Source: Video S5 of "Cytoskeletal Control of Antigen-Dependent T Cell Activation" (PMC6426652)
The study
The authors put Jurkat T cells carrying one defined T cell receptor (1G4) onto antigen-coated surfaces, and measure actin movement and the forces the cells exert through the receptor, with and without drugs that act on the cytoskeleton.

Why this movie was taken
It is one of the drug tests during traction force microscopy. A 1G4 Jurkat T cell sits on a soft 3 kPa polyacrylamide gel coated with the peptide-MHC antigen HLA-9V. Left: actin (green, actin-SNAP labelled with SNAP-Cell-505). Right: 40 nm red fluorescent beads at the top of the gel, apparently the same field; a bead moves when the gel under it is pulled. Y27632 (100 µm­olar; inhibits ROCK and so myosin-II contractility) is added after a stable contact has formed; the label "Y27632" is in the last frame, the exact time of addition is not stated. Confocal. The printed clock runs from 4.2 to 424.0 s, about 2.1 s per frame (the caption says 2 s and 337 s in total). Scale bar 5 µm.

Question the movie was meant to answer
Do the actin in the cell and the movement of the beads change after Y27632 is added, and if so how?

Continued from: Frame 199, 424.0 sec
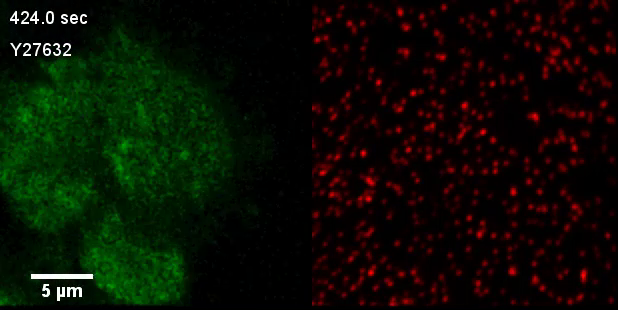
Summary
The T cell grips HLA-9V on the gel through its receptors and keeps remodelling an actin-rich peripheral band. In T cell synapses generally, polymerisation at the membrane and then myosin-II contraction drive actin inward (PMC12936205), loading the receptor bonds. Here rim actin flows inward at about 0.07 µm/s, and beads beneath the rim are pulled inward by 0.1-0.6 µm, then spring back within seconds.

At 4.2 s the contact is rounded, with a fairly continuous band around an actin-poor centre. From about 28 to 72 s the band splits into sectors and heals by sideways spreading, leaving temporary seams; another cleft opens near 80 s and closes by about 104 s. From about 90 to 140 s the flank opposite the indentation recedes by about 2 µm, and a faint actin patch forms in the centre. Actin-SNAP dims at 144 s along with the beads, so this is largely a focus disturbance.

The Y27632 label appears at 146.3 s. Afterwards the rim divides into more persistent lobes, the central patch grows into clusters, and the indented flank advances. By 424 s the ring is patchy, the lower lobe is nearly separate and the opposite edge has receded. Beads go on being pulled and released throughout.

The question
Actin does change after the label: the cell goes from a ring with a cleared centre (61.5 s) to separate sectors with central clusters (256.5 and 424.0 s). However, retreat, sectoring and the central patch all began before the label, and there is no vehicle control, so the drug's share is uncertain. Inward flow persists, at about 0.06 µm/s, and one edge keeps advancing, so ROCK activity is probably not essential for rim assembly or flow.

The beads keep moving in the same way. Abrupt outward returns of at least 0.1 µm occur beneath the contact before the label (18 in about 130 s) and after it (23 in about 275 s), with none among the few beads clear of the cell. The largest, almost 0.6 µm, comes at 246 s. In the same study's jasplakinolide movie, such excursions nearly stop after the drug. So Y27632 does not abolish the pull-and-slip cycle. Its rate is somewhat lower, but the contact also shrinks and these are few events in one cell. Steady tension cannot be judged without a cell-free reference.

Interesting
1. Pulling is local and sudden in its failure. Under the lower lobe one bead is held about 0.5 µm inward from before the label until 201 s, and its neighbour loads and slips twice by 246 s. Flowing actin probably drags receptor bonds until they break. I am confident of the movement, not of which bond fails. Repeating it on ligands with different off-rates, and with CK-666, would test it.

2. The contact shifts toward the indented flank. From 139.9 to 424.0 s that edge advances by at least 1.5 µm while the opposite edge recedes by several micrometres, leaving fine spikes. The synapse may be breaking symmetry toward a motile contact. I am confident of the shift but not of its cause, since retreat began before the label. Membrane-labelled cells given vehicle or Y27632 would test it.

3. Sectors spread sideways and meet at actin-rich seams (61.5 to 72 s). These could be travelling waves of Arp2/3 activation or membrane folds. The movement is clear, the mechanism is not. Imaging an Arp2/3 or WAVE reporter with TIRF and a membrane dye would separate them.

4. Actin clusters persist in the formerly cleared centre, first faint from about 108 s and forming a curved strip by about 365 s. Weaker myosin-driven clearance could help retain filaments, or new foci could assemble at receptors. I have low confidence in either, because the patch predates the label. Imaging myosin-II and receptor clusters, and washing out the drug, would help.

